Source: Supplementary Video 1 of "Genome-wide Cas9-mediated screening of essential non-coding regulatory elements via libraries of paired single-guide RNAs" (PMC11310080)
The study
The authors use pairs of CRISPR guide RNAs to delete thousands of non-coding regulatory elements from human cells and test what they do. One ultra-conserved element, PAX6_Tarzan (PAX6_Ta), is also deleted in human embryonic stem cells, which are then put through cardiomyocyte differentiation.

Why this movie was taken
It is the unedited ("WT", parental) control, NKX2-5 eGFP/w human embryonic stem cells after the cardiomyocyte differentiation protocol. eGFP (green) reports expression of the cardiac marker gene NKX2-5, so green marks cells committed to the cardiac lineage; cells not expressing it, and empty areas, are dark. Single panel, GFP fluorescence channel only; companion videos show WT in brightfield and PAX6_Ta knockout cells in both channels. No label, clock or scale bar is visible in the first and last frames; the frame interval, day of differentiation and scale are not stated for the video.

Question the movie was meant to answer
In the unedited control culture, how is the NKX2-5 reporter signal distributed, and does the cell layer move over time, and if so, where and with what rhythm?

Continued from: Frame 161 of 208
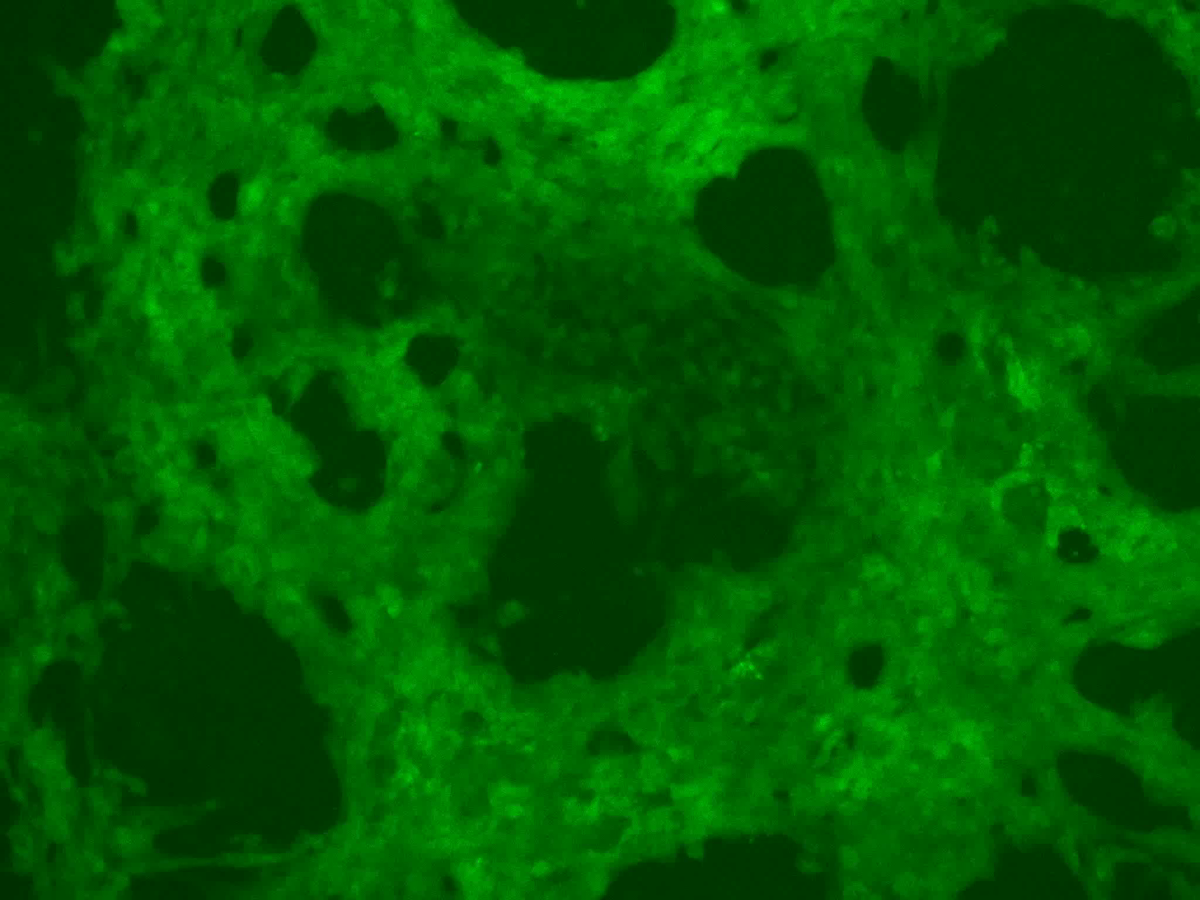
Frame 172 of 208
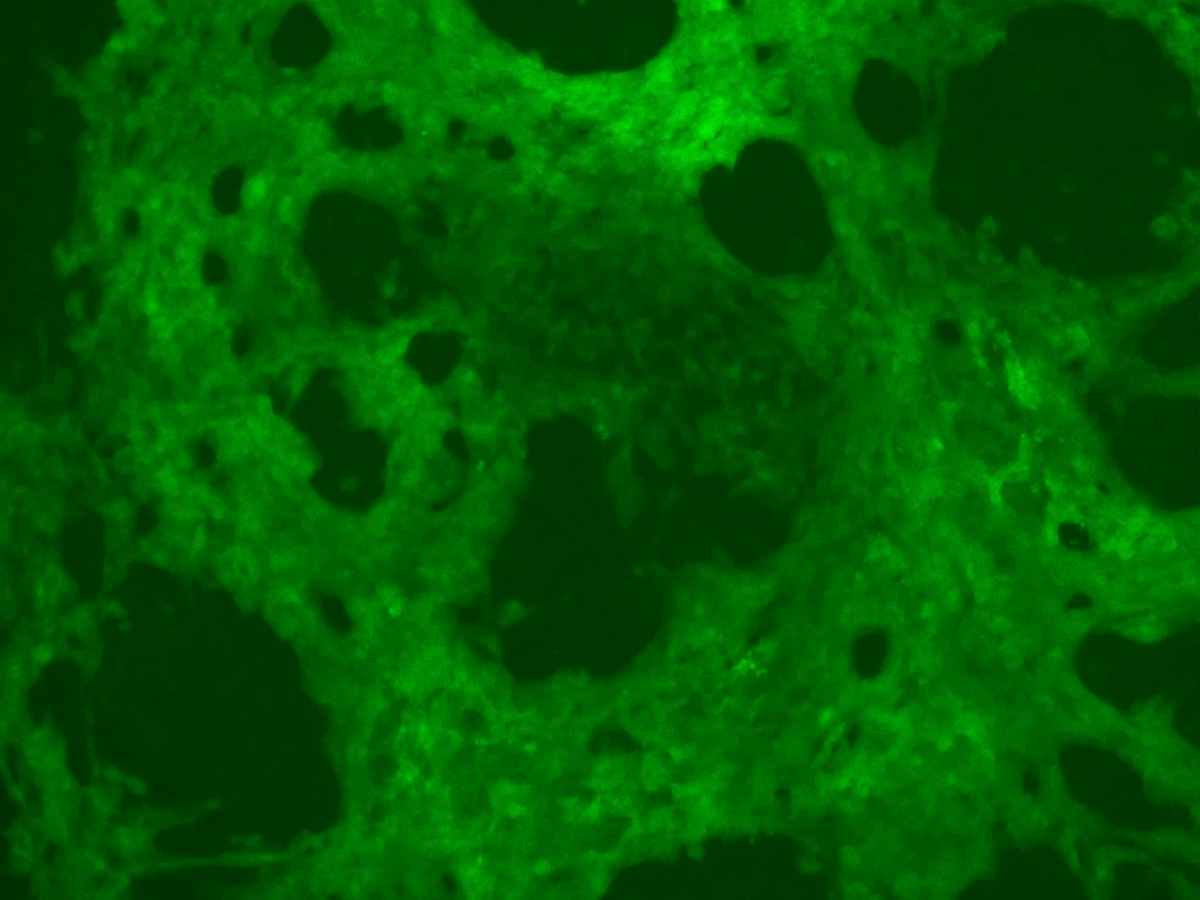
The cardiac layer tops out its fourth upward stroke and again passes shortening to the two later sites. The NKX2-5-positive tissue above the weak central region rises until about frame 167, then its upper part turns down and left while the lower rim of the gap it borders stays raised, so the gap begins to tilt and flatten. Tissue farther down the right-hand band is still rising at frame 172, and the small gap at its lower end becomes taller. These opposing movements are hard to explain by one distant pull and suggest that sarcomeres shorten within the band.

The upper-left gaps move right, the upper-right gap widens leftward and the topmost gap narrows, as the bright upper tissue between them brightens, probably by compaction, though bulging through the focal plane could contribute. The turnaround comes about 45 frames after the last, with the same order, supporting one shared impulse that travels or triggers contraction unevenly. The left margins remain nearly still.

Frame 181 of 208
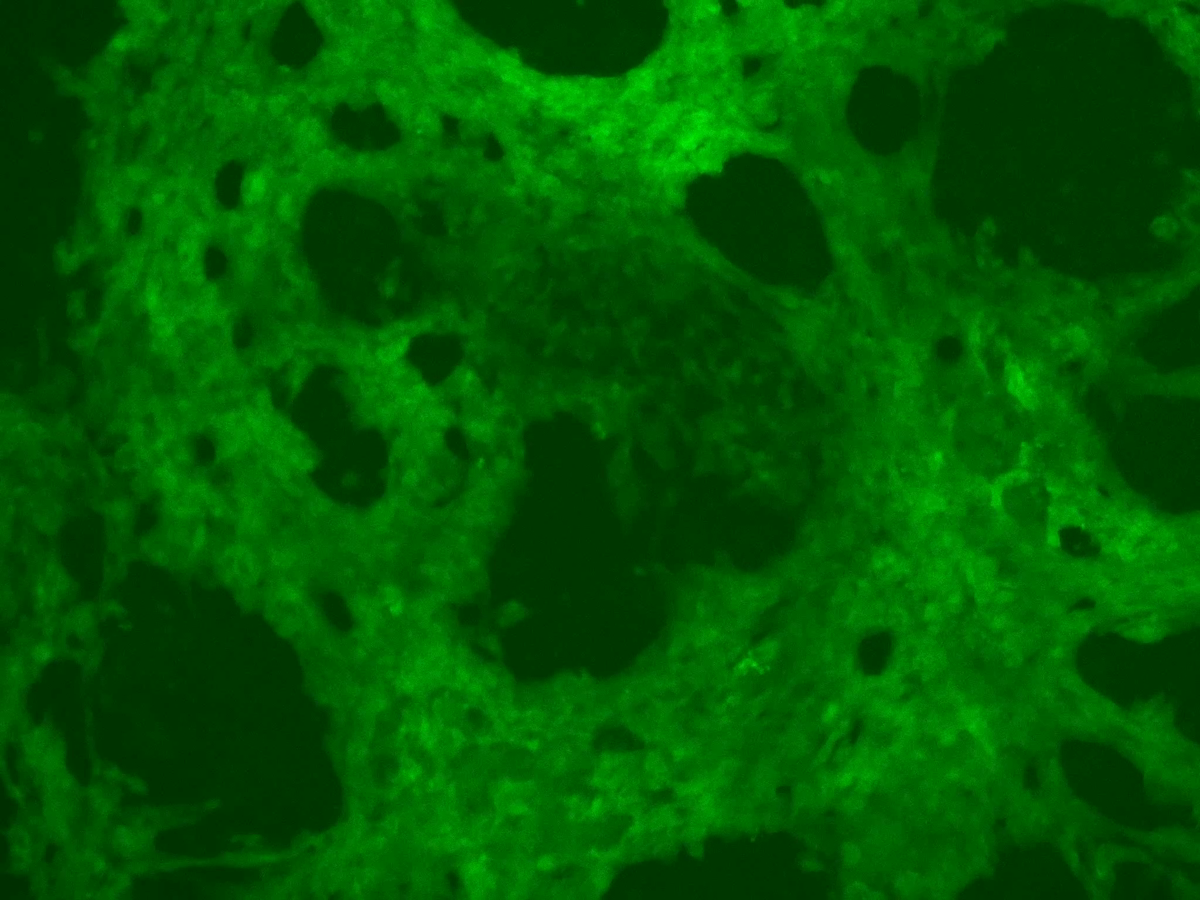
The cardiac layer leaves the late phase of its fourth observed beat and relaxes in the same order as before. The NKX2-5-positive tissue above the weak central region moves down and left, most quickly until about frame 177, and leaves its gap tilted and oblique. From about frame 175 the upper-left and topmost gaps drift left as the bright upper tissue dims slightly and spreads, as expected if compacted cells are lengthening again. In the right-hand band, the upper tissue keeps descending while the lower end rises until about frame 178 and then turns down; the small gap there becomes shorter and rounder, so that site is probably starting to release too.

The slowing comes about 45 frames after its counterpart in the third beat, so relaxation keeps the beat's timing as well as contraction. In other stem-cell-derived cardiomyocytes, SERCA pumps calcium back into the sarcoplasmic reticulum between transients [PMC3069979], and sodium–calcium exchange also exports it; this probably happens here but is not reported by eGFP. The left margins remain nearly still.

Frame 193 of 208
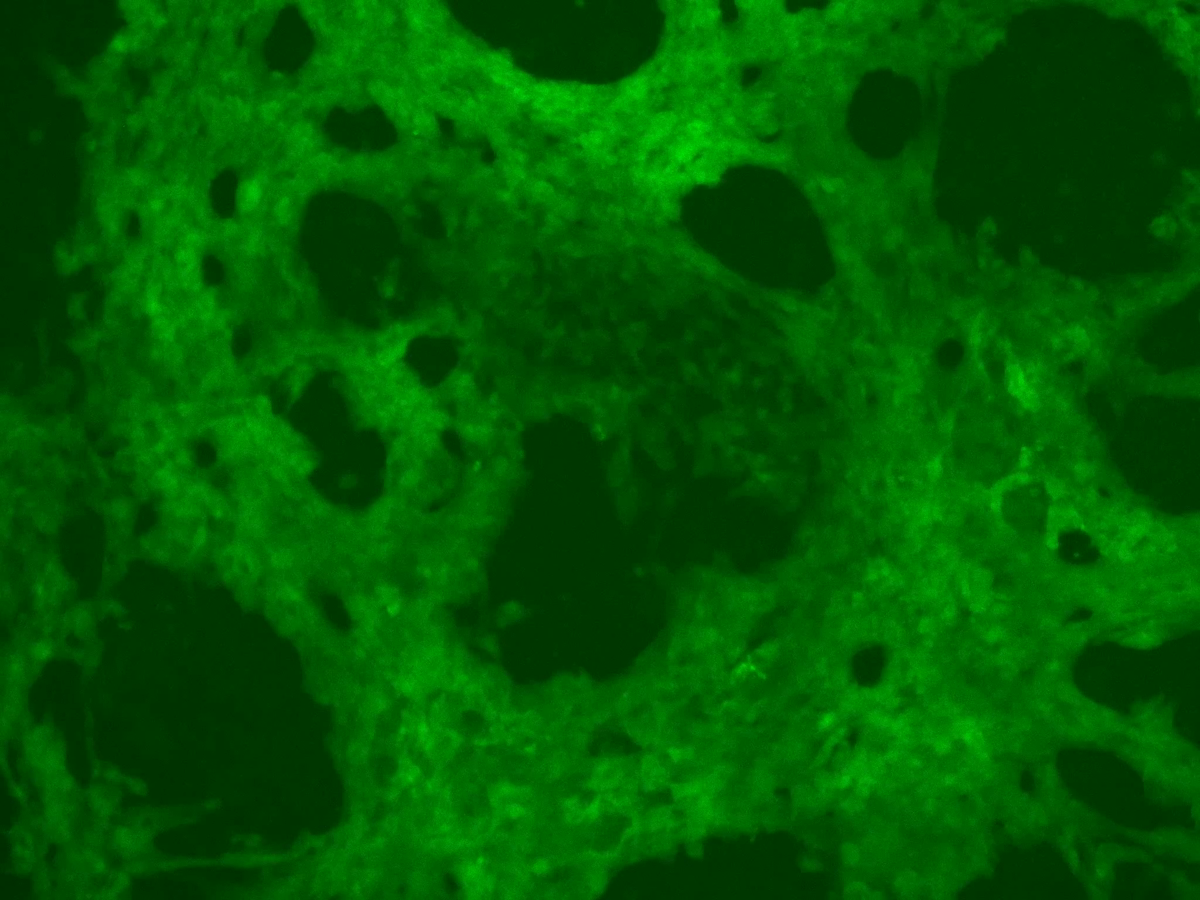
The cardiac layer completes the relaxation of its fourth observed beat and settles toward rest. The right-hand band, which I judged to be just starting to release, now does so clearly: the small gap at its lower end moves down and left and becomes slightly rounder, mostly before about frame 187, then ever more slowly. The upper-left and topmost gaps drift left and down together, while NKX2-5-positive tissue above the weak central region covers the last third or so of its return, leaving its gap wide and oblique. With no sites converging, this slowing motion is probably passive recoil as cross-bridges detach and the stretched sheet regains its resting length.

This matches the third beat's late relaxation, about 45 frames earlier, and the right-hand band is again among the last to settle. No new upward stroke has begun; at the established interval one would be due near frame 197, a prediction the remaining frames can test. The left margins and reporter pattern are essentially unchanged.

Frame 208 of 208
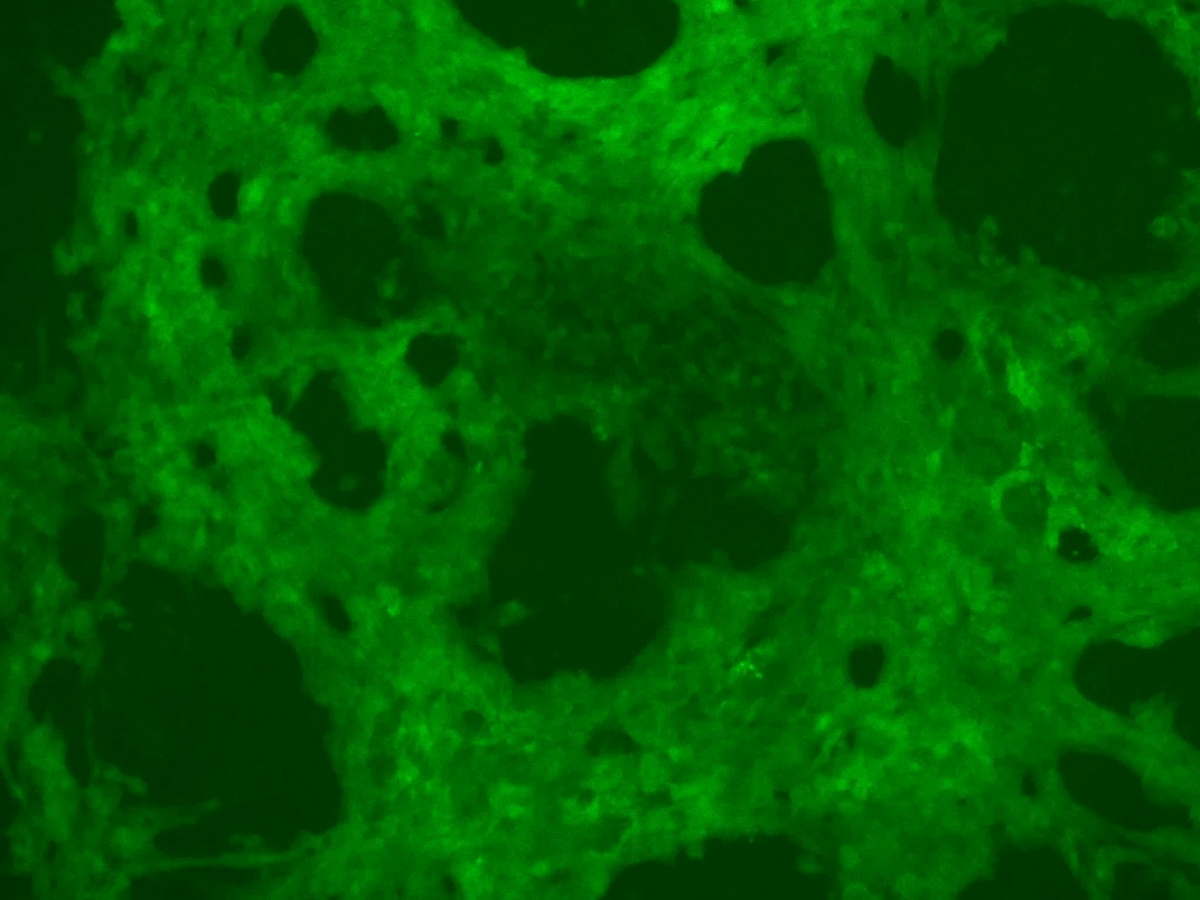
The cardiac layer rests, then fires a fifth upward stroke close to when the earlier rhythm predicted. The NKX2-5-positive tissue above the weak central region barely moves until about frame 198, creeps upward by frames 201–203, then accelerates up and right to the end. The oblique gap it borders becomes upright, the small upper-right gap narrows and rises, the topmost gap shifts right, and tissue partway down the right-hand band rises slightly. All are drawn toward the same upper-right tissue, as expected if sarcomeres there shorten first and pull on their neighbours.

The onset comes about 45 frames after the fourth, giving four similar intervals: good evidence for steady spontaneous beating, probably paced by one recurring impulse, though the rate in seconds is unknown. The movie ends mid-stroke, so handover to the later sites is not seen for this beat. The left margins again stay nearly still despite expressing the reporter, whose pattern is unchanged: in this control culture, cardiac commitment is widespread but visible movement is regional.

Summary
This unedited culture is a connected sheet of cells, and about two-thirds of the field has switched on NKX2-5, so commitment to the cardiac lineage is widespread. The sheet beats spontaneously, in a repeated order. After a rest of only a few frames, tissue in the upper right shortens first, pulling its neighbours up and right and stretching them; the strokes start near frames 17, 62, 107, 152 and 197. Shortening then appears at two later sites, the brightest upper tissue and the right-hand band (near frames 38, 84, 128 and 172), while the upper-right tissue relaxes. The later sites then release, the right-hand band slightly last (clearest at 128–138 and 172–187), and recoil continues, ever more slowly, almost until the next stroke.

From other cardiomyocyte work, calcium-triggered sarcomere shortening and gap-junction conduction would explain this, but eGFP reports neither. The reporter pattern is almost identical at every rest, with about 2% overall dimming that is probably bleaching. Tissue at the late sites brightens by up to a tenth when it shrinks by about a tenth and dims again as it spreads, so this is compaction, not new reporter. The fifth stroke is cut off by the movie's end.

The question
The movie answers this partly: clearly for distribution and regional movement, and in frames only for rhythm. NKX2-5 reporter signal forms a broad, continuous network around dark gaps, brightest in the upper tissue and weak in the centre (frame 1 onward). The layer moves repeatedly, mainly in the upper-centre, upper-right and right-hand tissue, by up to about 3% of the field width; the left margins move about a tenth as far and the lower-left tissue less still. The beat repeats every 45 frames, to within about one frame, over four intervals; frames 62–73, 107–118, 152–161 and 197–208 show the strokes best. The rate in seconds cannot be given. The companion brightfield movie of the same field beats too. It shows that the gap beside the weak region, the topmost gap and the small upper-right gap are largely cell-free, whereas the large upper-right, lower-left and central gaps hold many reporter-negative cells or clumps along with some bare patches.

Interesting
Shortening follows a fixed order, with two sites reaching their smallest area about 7–10 frames, roughly a fifth of a beat, after the upper-right tissue in every complete cycle. One impulse conducted slowly, slower local contraction, or a strong early upper-right pull that stretches its neighbours before they can shorten could explain it. The last fits the bright upper tissue and the band, which lengthen first, but not the tissue beyond the band, which hardly stretches. In another stem-cell-derived sheet, contraction began at several sites although excitation travelled in one direction [PMC7511828], so the order of motion need not be the order of excitation. I am fairly confident of the order, not its cause. Voltage or calcium imaging alongside motion tracking, with and without a gap-junction blocker, would separate these.

The left margins express NKX2-5 but barely move, and what movement they show comes late in the beat, in step with it. Their cells may be less mature, poorly coupled, non-myocyte, firmly anchored or simply dragged by their neighbours. The small movement is clear; the reason is a guess. Calcium imaging, then staining for cardiac troponin T, α-actinin and connexin 43, plus traction-force measurement, would help.

The weak central region, with scattered positive cells, is not empty in brightfield; it may be thin or rich in non-cardiac cells, and could divert conduction around it. I am unsure, since brightness depends on thickness. Confocal sections with a nuclear stain and lineage markers would show composition; optical mapping would show whether impulses cross it.

